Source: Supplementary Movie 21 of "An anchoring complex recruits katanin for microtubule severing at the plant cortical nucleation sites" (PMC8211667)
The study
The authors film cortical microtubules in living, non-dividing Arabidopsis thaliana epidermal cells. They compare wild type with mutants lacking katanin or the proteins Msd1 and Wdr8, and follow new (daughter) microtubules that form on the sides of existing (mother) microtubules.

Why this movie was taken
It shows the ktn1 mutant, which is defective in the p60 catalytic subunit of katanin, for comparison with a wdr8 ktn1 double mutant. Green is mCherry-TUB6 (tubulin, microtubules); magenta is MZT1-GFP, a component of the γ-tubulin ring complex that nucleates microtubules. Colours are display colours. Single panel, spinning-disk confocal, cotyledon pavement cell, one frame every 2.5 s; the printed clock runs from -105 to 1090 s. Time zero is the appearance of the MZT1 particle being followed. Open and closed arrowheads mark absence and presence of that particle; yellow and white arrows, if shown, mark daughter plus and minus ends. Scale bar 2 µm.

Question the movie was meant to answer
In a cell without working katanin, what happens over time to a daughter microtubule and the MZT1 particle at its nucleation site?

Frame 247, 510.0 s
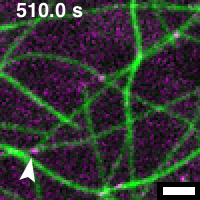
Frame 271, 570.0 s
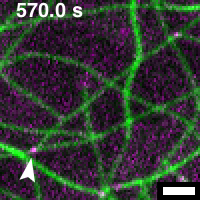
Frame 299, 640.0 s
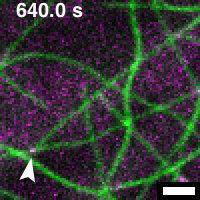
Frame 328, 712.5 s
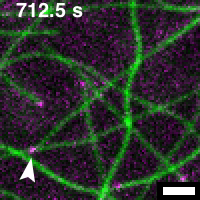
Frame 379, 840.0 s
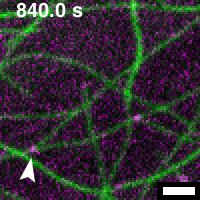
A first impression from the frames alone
MZT1 arrives late on an old, slowly receding microtubule end and leaves again without working p60. Seen: the thin microtubule's end is bare at 680 s, carries a very distinct MZT1 particle at 712.5 and 747.5 s (notes: about 705 to 757 s), and is bare again at 782.5 s. No branch grows there. Inferred: the recession is slow enough for a minus end, so a complex probably bound a free minus end it did not nucleate, instead of arriving by docking on a mother. The end hardly moves while MZT1 is present, which suggests capping. The protection is uncertain, because the bare end also seems to pause between 782.5 and 815 s. Alternatives are a complex docking by chance on the lattice next to the end, or a particle passing through in the cytoplasm. Late capping of free minus ends by γ-tubulin complexes is not part of the mother-daughter scheme in the background.

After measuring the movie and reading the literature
Nucleation-complex marker visits an old microtubule end
In one plant cell lacking working katanin, a bright dot marking the microtubule-nucleating complex appeared once on the bare, slowly shrinking end of an already existing microtubule, stayed about 50 seconds, moved back slightly with that end, and left abruptly.

Plant cortical microtubules are usually born from γ-tubulin complexes docked on the side of an older microtubule. When a daughter is freed, the complex disappears and the bare minus end shrinks slowly. In the ktn1 movie, one event, on one end, appears to run the other way. No polarity marker, second ring-complex subunit or larger sample was available, and the test for protection of the end came out negative.

A bundle crossing the lower left thins until one microtubule remains. A kymograph along it shows one end receding slowly from about frame 170 to 450, while other ends in the bundle grow and then collapse over about 9 µm in about 20 s, as plus ends do. The slow end is therefore very probably a minus end. It carried no detectable MZT1 until frame 324. Over three frames a spot as bright as ordinary nucleating particles built up at its tip. It stayed until frame 345, about 52 s, and was gone in the next frame. Tip signal was near zero before and after. No branch formed and tubulin did not rise.

After 25 s without movement the particle shifted back 0.20 µm with the tip. Six other MZT1 particles, measured identically, stayed put (SD 0.02-0.05 µm), but the largest excursion, 0.165 µm in 289 overlapping windows, is not far below. In the last two frames the tubulin edge lay 0.05-0.11 µm behind the particle, as expected if the end had shrunk past a docked particle. I keep chance docking beside the end at about 22%.

The complex is not shown to protect the end. Shortening had already slowed before MZT1 arrived (0.29 µm/min), was 0.43 µm/min with it, and nearly stopped later without it (0.07 µm/min). A third of bare windows were slower than the MZT1 window.

It was not repeated in 4 other movies. One free minus end each in Movies 11 and 23 stayed bare for the short times shown, and Movie 12 had no clear case. An end-located particle in Movie 22 reads as nucleation. This is a weak negative.

The paper does not report the event in the passages read. Figure 4a comes from this movie but follows another line and omits 200-800 s; Supplementary Figure 6 shows another cell. The kind of event is known: purified human γ-tubulin ring complexes land on existing dynamic minus ends and leave after about a minute. Searches found no plant example, but covered only open titles and abstracts. I judge it a real, single, in-cell observation, best read as a known in vitro behaviour. The next test is many free minus ends with a core ring-complex subunit and SPIRAL2.

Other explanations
1. Complex docked by chance on the lattice beside the end and lost when the end passed it (about 22%). For: docking is the usual behaviour; first 25 s static; tubulin edge behind the particle in frames 345-346, at loss. Against: net 0.20 µm movement with the tip over the second half, more than any of 289 overlapping reference windows, though by a small margin. Chance: about 7 new long-lived particles on about 90 µm of microtubule; one falling within a 0.4 µm window at this end is roughly 3% (inference; higher if several ends were available).
2. Cytoplasmic or vesicular particle passing by (about 4%). Against: 21 frames at the tip, sharp like docked complexes.
3. Failed or parallel bundle-forming nucleation at the end (about 6%). Against: no tubulin increase, no branch. A very short daughter cannot be excluded.
4. Plus end with MZT1 (about 2%). Against: slow recession for minutes.
5. Display or channel artefact, arrow, repeated frame (<1%). Against: no label there, no repeated frames, tip signal near zero before and after.

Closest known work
PMC9930161 (opened; J Cell Biol 2023), the nearest: purified human γ-TuRC binds pre-existing dynamic minus ends in vitro; most events bind then leave, mean residence 0.80 ± 0.20 min (10 min experiments) or 1.30 ± 0.30 min; growth and shrinkage are suppressed while bound. Same: landing on an existing end, about 1 min dwell, departure, bare dynamics after. Differs: purified human proteins; clear suppression, which is not shown here. What is left as new: one apparent instance in a living interphase plant cell, with MZT1 as the only marker.
PMC8211667 (source, opened): lattice docking, and loss at release.
PMC10940162, PMC7280788, PMC13082017 (abstracts only): γ-TuRC caps at nucleated or mitotic minus ends.
PMC10756542, PMC10980340 (openings only): SPIRAL2 binds and stabilises plant minus ends; a different protein. PMC10980349 could not be opened.
No plant report of a γ-tubulin complex landing late on a free minus end came up in 8 searches, which cover only titles and abstracts of openly licensed papers.

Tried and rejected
Protection by MZT1: unsupported; bare windows before and after are as slow or slower. Earlier MZT1 on the same end: the only other kymograph blobs of 6 frames or more were at frames 46-60 (the second coincides with the yellow arrow, in both channels) and weakly at 189-195 away from the receding end, so no earlier visit was found. A second case in Movie 22: looked promising, but the particle appears on the mother lattice and a daughter then grows from it. Movie 11: the bundle-end particle is stationary and looks like a nucleation site; my kymograph path missed that microtubule, so it was judged by eye only.

